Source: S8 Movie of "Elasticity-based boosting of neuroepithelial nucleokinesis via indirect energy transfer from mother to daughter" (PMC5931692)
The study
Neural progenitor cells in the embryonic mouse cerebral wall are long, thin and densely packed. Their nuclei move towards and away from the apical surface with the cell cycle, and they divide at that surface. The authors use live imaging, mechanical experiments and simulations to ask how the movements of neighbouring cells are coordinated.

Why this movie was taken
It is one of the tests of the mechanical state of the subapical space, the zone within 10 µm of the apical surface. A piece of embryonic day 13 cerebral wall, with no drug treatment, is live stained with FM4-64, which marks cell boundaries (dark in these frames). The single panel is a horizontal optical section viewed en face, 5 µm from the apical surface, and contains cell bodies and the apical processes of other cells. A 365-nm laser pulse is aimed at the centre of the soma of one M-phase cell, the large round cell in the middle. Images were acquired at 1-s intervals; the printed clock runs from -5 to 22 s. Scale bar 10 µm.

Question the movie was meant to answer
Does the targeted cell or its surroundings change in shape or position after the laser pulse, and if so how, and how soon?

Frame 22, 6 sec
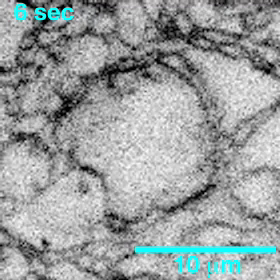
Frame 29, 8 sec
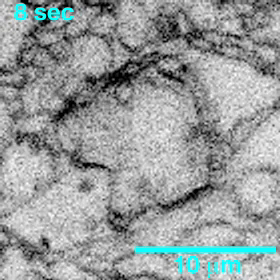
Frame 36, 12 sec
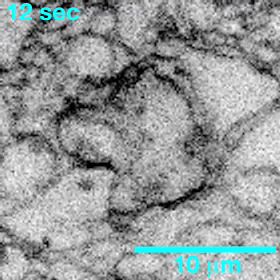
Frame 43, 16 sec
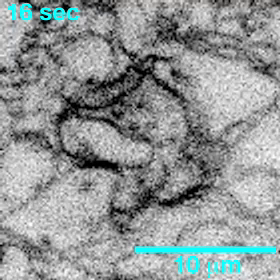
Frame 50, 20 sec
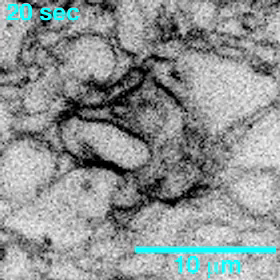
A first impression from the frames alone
A clear, membrane-bound lobe appears inside the injured cell behind a grey front. Seen: a faint slanted grey zone enters from the left by 6-8 s. A clear oval lobe resolves inside it by 12 s and is enclosed by membrane at about 6.5 µm by 16 s. It then stops lengthening and stays as clear as intact neighbours while the surrounding cytoplasm greys. Inference: an intact neighbour's soma or process is probably entering obliquely from another depth, so its tilted membrane is cut before its interior. This would mean neighbours can fill the lost volume from above or below as a finger several µm long, not only by bulging in the plane. A large vacuole, or a bleb of the injured cell that keeps dye out, would also look clear and membrane-bound.

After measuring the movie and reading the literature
A neighbour seems to fill an injured cell
In the one injured dividing brain cell that could be examined this way, a clear membrane-bound lobe appeared inside the cell's old outline within about 15 seconds of the laser pulse, and it is probably a thin neighbouring process seen widening into the space; the authors coloured and outlined it in their figure without discussing it.

The test that would settle this, separate labels for the injured cell and its neighbours with fast z-stacks, is not in the material, and only one ablated cell was imaged with its neighbours stained. What follows is 1 of 1 cell in one optical plane.

Seen: the injured cell acquires a clear, membrane-bound lobe on its left side. A grey zone spreads from the left, then a clear oval resolves behind it and closes by about 16 s. One dark edge advances about 2.4 µm over frames 28-44 and stops, while its contrast rises. Spots in its path darken and then clear, mid-lobe before tip, while a spot elsewhere in the cell darkens without recovery. Another target spot, where a small second ring forms, also dips and recovers, so this behaviour alone does not identify the lobe.

The best clue to ownership is where the lobe begins. Before the pulse a thin clear profile lies against the target's left wall. Its outer wall persists and becomes the lobe's left wall. The shared wall fades, an edge appears farther right, and a stub of the old wall remains as the notch in the lobe. The lobe is therefore probably that thin process. This disfavours a vacuole or a bleb of the injured cell. The link is inferred, because the shared wall is nearly invisible for seconds and a remnant stays in place while the edge moves.

Untested: cause and mechanism. The section appears to grow from 2-5 to 17.5 µm2, but intact neighbours also measured 1.2- to 1.6-fold larger with the same segmentation, and the tissue shifts at the pulse. Swelling, supply from another depth and a wider part moving into view cannot be separated. The first reader's neighbour inference is supported; the separate finger from above or below is not shown, because the process was already in the plane.

The paper had already assigned this object. Fig 3F colours the lobe yellow, as a surrounding apical process, at 13 and 23 s, and outlines it. The text reports only a quick centripetal shift. That is a reading of the same pixels, not an independent test.

No other movie tests it. S9 and S26 label only the target, and S9 shows no indentation; S18 and S19 injure processes instead. Elsewhere, neighbours invade injured cells' space over tens of minutes or more than a day. What remains is a detail the authors drew but did not discuss.

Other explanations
1. Bleb or sealed pocket of the injured cell (about 13%). For: S26 shows an ablated cell putting out a large bleb, though apically (1 cell). Against: the lobe's left wall is the thin neighbour's outer wall; lobe mid and tip stay clear while a target spot greys; the paper reports no fragmentation and a continuous membrane.

2. Vacuole or swollen organelle (about 4%). For: a small clear ring forms in the target near (150,122), frames 48-56, and its spot also dips and recovers. Against: the lobe reaches beyond the old target edge.

3. Dye flooding the target, with a spindle or chromosome region excluding it (about 3%). For: dye entry may explain the general greying. Against: an excluded region should stay clear, whereas the lobe region greys then recovers; the lobe also overlaps the neighbour's place.

4. Membrane loss merging target and thin neighbour, then resealing (about 5%). For: the shared wall fades, and a stationary remnant stays while the edge moves. Against: a sharp right wall with clear contents forms later.

5. Depth shift of the tissue showing a wider part of the neighbour. This is compatible with neighbour identity but would remove the growth claim. For: the background jumps at the pulse and the top and left regions keep decorrelating; intact neighbours also measure larger. Against: lower-left registration is roughly steady in frames 28-55, and the moving edge is local to the target.

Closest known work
PMC5931692 (source, opened) is the nearest: same movie, same lobe coloured and outlined as a surrounding process. It describes displacement only; all that is left as new is the oblique grey front, the wall-by-wall sequence, and a possible but unproven enlargement, in 1 cell.

PMC7810754 (opened): neighbours extend basal lamellipodia under laser-killed MDCK cells. Same: neighbours occupy an injured cell's space. Differs: Rac1-dependent, basal sealing in 30 min, not seconds.

PMC5602105 (opened): basolateral protrusions of supporting cells reach cochlear lesions, shown in 3D. Same: invasion from other depths. Differs: 1.5 days, adult tissue.

PMC5122735 (opened): apical-surface laser ablation in the same tissue; mentions possible lateral compression of processes; no soma ablation in the passages read.

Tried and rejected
Repeated or spliced frames: rejected. Drift or refocusing as sole cause: not favoured but not excluded. S9 contrast-stretched for a labelled ring or an indentation: neither seen; the label fades, so weak evidence. S19 and S18: small ring-like profiles in damaged debris, different injury and time scale. S26: apical bleb, neighbours unlabelled. Watershed control on intact neighbours: failed, with merged basins and apparent growth of about 1.2- to 1.6-fold in neighbours expected to be steady. Literature searches for second-scale filling by neighbours: no direct match. Call limit reached after a check, so no further test could be run at revision.

